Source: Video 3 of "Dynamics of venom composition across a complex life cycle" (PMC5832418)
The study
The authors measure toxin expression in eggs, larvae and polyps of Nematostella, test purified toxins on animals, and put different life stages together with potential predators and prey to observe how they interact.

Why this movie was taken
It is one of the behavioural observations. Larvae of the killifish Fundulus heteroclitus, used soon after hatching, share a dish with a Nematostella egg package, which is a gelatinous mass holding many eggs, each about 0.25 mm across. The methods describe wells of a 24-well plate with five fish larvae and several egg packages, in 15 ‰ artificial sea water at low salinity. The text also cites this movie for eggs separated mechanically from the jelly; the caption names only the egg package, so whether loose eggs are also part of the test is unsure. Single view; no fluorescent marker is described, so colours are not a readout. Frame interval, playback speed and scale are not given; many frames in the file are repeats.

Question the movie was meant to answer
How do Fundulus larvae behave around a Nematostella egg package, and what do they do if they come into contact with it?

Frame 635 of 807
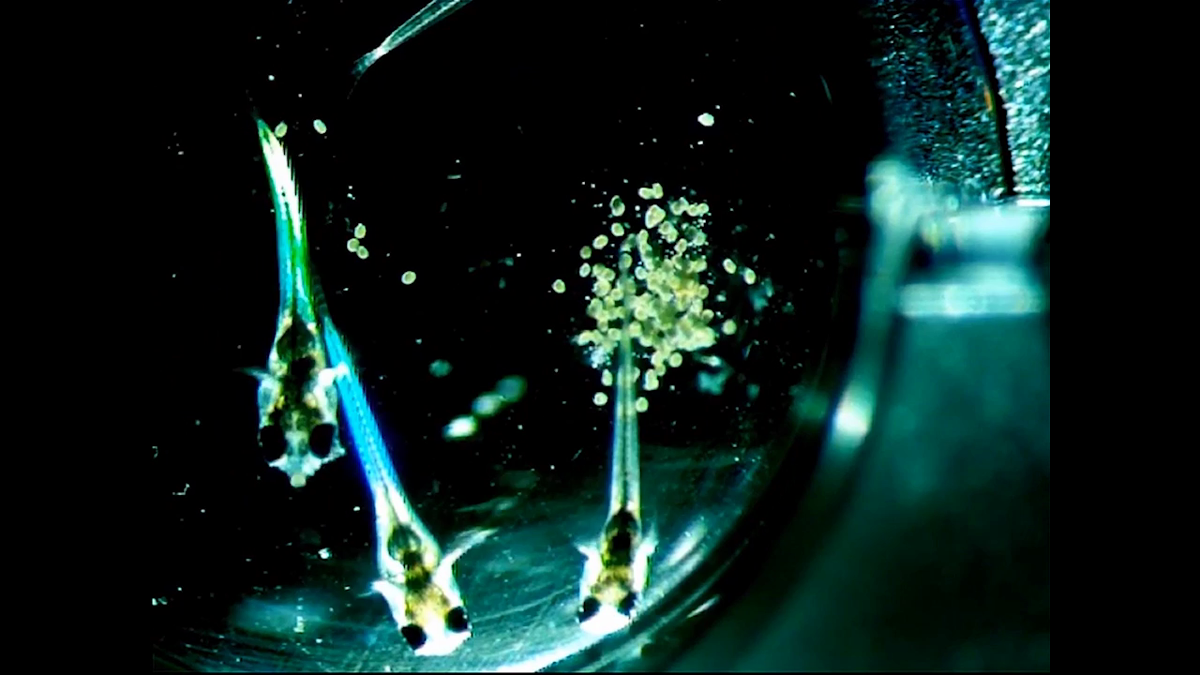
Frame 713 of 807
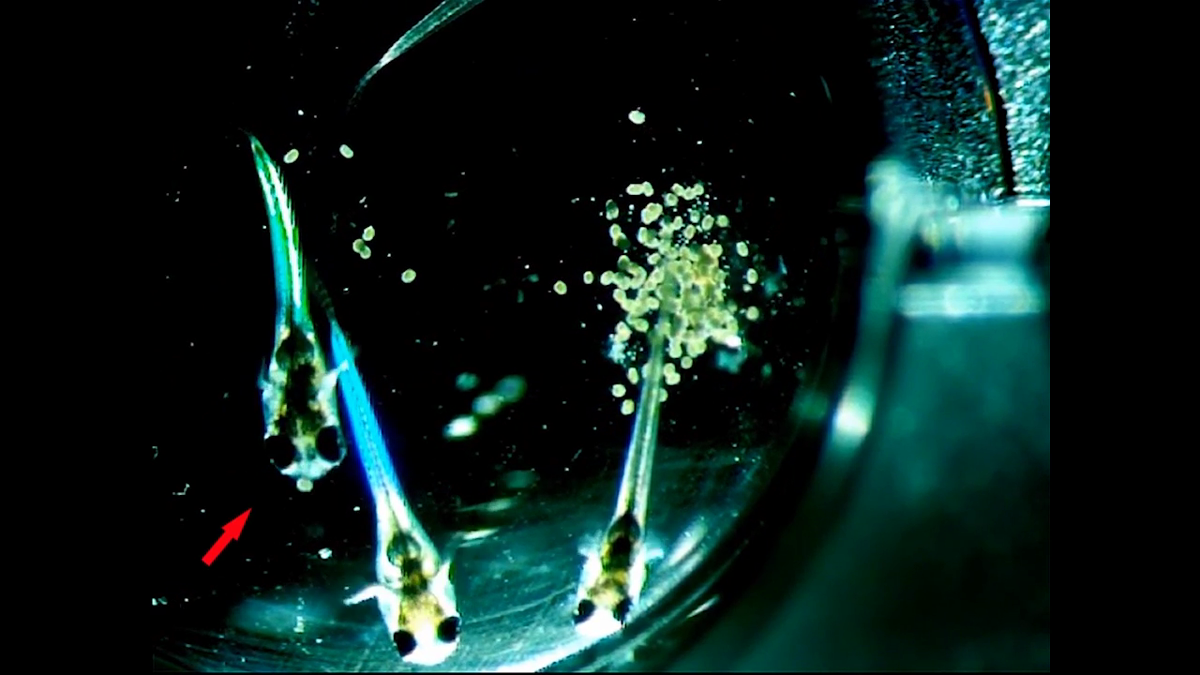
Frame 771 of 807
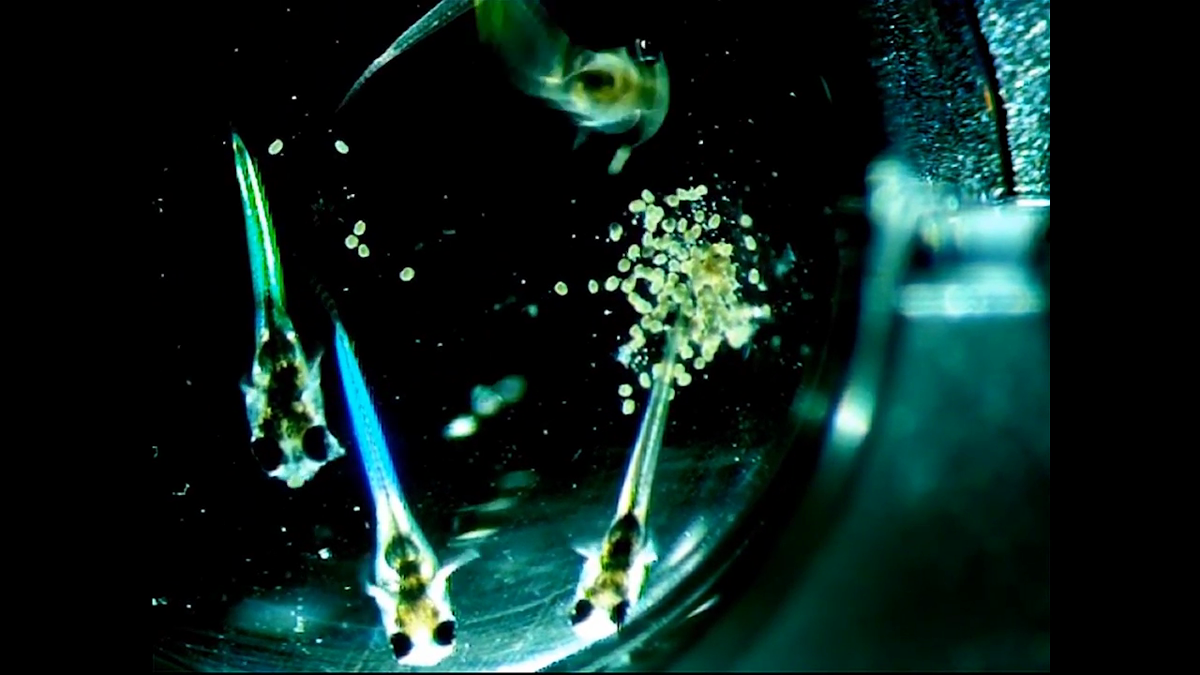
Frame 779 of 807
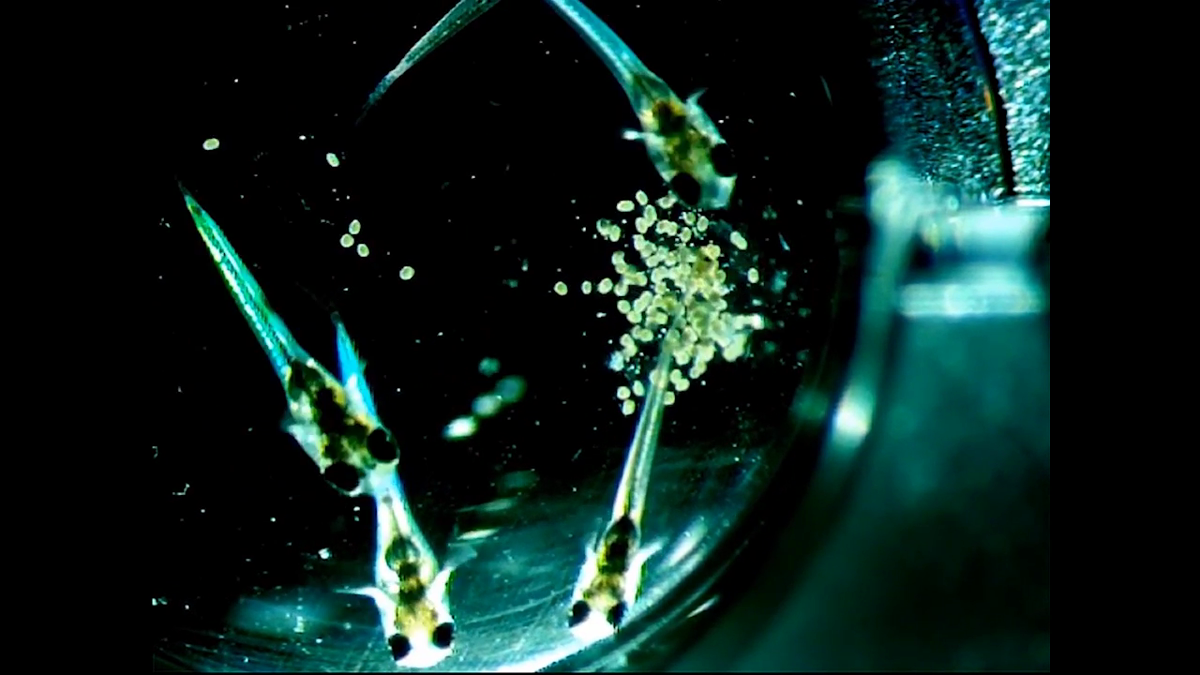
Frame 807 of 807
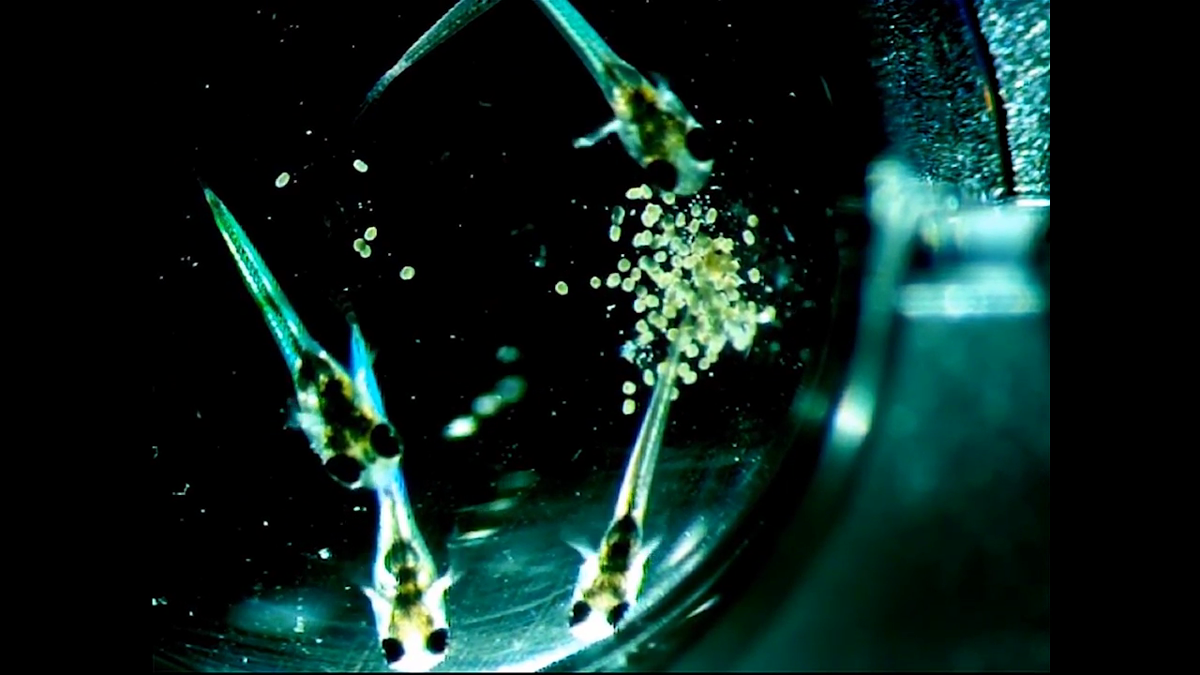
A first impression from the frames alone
The fish repeatedly takes in, expels and retakes the same egg instead of refusing it once. The notes record the egg free ahead of the snout at 681, 749 and 773. Each time it is back at the lips or pursued. It is fully hidden in the mouth at about 707-711 and 737-747, with a probable further round at 783-797. A clearly aversive item would normally be dropped and left. The cycling suggests oral testing or a handling problem, or deterrence too weak or slow to cancel feeding motivation within this clip. The authors' caption describes swallowing and ejection, but not continued pursuit. Cause and final outcome are not shown.

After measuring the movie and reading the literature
Young killifish mouths one anemone egg repeatedly
In one filmed case, a young killifish took what looks like the same sea anemone egg out of view at its mouth twice and let it go each time, a cycle that other studies describe as ordinary food testing in fish, although the cause and the ending are not shown here.

What the movie cannot show comes first: the cause of the releases, whether the hidden egg lies inside the mouth or under the chin, and how the encounter ends. No palatable or inert item was filmed as a control, and the frame rate is unknown.

What is seen is one killifish larva and, almost certainly, one anemone egg. Twice the egg disappears completely at the mouth (frames 707-711 and 737-747), and both times it reappears. Three times it is clearly free ahead of the snout: at 681, 749 and, farthest, 773. Two of these three releases are followed by a clear return to the lips. The third is followed by a lunge with a blurred egg at the snout. Only one of the three, at 681, leads to a later complete disappearance. Only one involves pursuit; otherwise the egg travels back to a nearly still head, as suction or a jelly tether would do. The proposed further round at 783-797 is not supported, because no egg is visible. A test for the egg's colour showing through the snout while hidden was negative, so intake is inferred.

The pattern is not consistent across other encounters. A second larva in the same scene shows lip contact, separation and a lunge, but no disappearance. In Video 4, one of three clips shows a probable retake of a planula, one shows hovering without a take, and one shows a single take and departure.

The best reading, at about even odds, is ordinary oral testing. In four reef fish species, final rejection or ingestion is usually preceded by intermediate rejections and quick re-grasping; in blue gourami, repeated grasps occurred in over half of trials for most pellet types. This undercuts the premise that a distasteful item should be dropped once. The main rival is mechanical: larval fish can lose prey through reversed flow. Stickiness is a third possibility. None of these is tested here, and no toxin is manipulated.

The paper reports that mechanically separated eggs are ejected, while cysteine-freed eggs are eaten. Its Methods describe isolated-egg trials with one larva and say that adverse reactions could not be counted exactly. This scene holds several fish and an egg mass, so it is not that assay. Figures 2, 6 and 7 and the reporting form do not plot or count retaking. What remains new is one recorded instance of a known behaviour with this predator and this egg. Filming freed eggs and egg-sized beads from the side, to the final outcome, would decide the cause.

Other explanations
1. Mechanical in-and-out failure of larval suction or handling, about 0.3. For: documented in larval Sparus (PMC7240303); long contact at the lips; return to a still head. Against: that mechanism expels prey as the mouth closes, while here the egg stayed out of sight for 2 and 5 distinct images (real time unknown); larvae are reported to eat cysteine-freed eggs, so size alone does not bar swallowing.
2. Egg stuck to the lips or tethered by jelly, slipping under the chin, about 0.15. For: return to a still head at 683 and 749-755; the hidden egg is not visible through the snout; jelly may remain. Against: no strand seen, release to 33 px at 773, and the fish lunged after it. Egg orientation changed (67, 51, 34 degrees), but the egg is nearly round, so this is weak and not used.
3. Toxin-specific deterrence too weak or slow, demonstrably separate from ordinary testing, under 0.05: nothing here manipulates or measures a toxin, and cysteine may remove jelly, stickiness or a compound.
4. Egg swap or edit, under 0.02: no cut within the scene; size and position are consistent.

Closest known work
PMC7145852 (opened, passages): nearest. Four reef fish species given flavoured agar pellets; repeated intermediate rejection and rapid re-grasping usually come before ingestion or final rejection. Same cycle; differs in species and artificial food.
PMC7198607 (opened, passages): blue gourami; repeated grasps counted, typically up to 6-8 and at most 11-16. Same cycle, quantified.
PMC7240303 (opened, passages): larval Sparus; in-and-out prey movement from flow reversal. Similar movement, mechanical cause.
PMC10753513 (opened, passages): formoside and zebrafish larvae; deterrence, no retaking in the passages found.
PMC10936874 (opened, passages): Nematostella Nv1 and mummichog larvae; proximity and attraction, no egg mouthing in the passages found.
PMC5832418 (source): ejection reported, retaking not mentioned.
Left as new: one recorded instance with a killifish larva and an anemone egg.

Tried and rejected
Went against the reading: the hidden egg is not detectable through the snout; only 1 of 3 clear releases led to a later full disappearance; head almost still in 2 of 3 returns; no egg seen at 783-797; second fish shows no disappearance of its egg; Video 4 clips 2 and 3 show no retake. Rejected: splice or egg swap. Dropped: egg rotation as evidence against a tether, because the egg is nearly round. Not possible: seconds (frame interval unknown), jaw and gill-cover motion, a control item. Snout segmentation sometimes included the egg (negative gaps), and some positive gaps of 5-10 px occur at frames where the egg touches the lips, so only 681, 749 and 773 count as clear releases. The colour filter in a check also picks up fish parts.

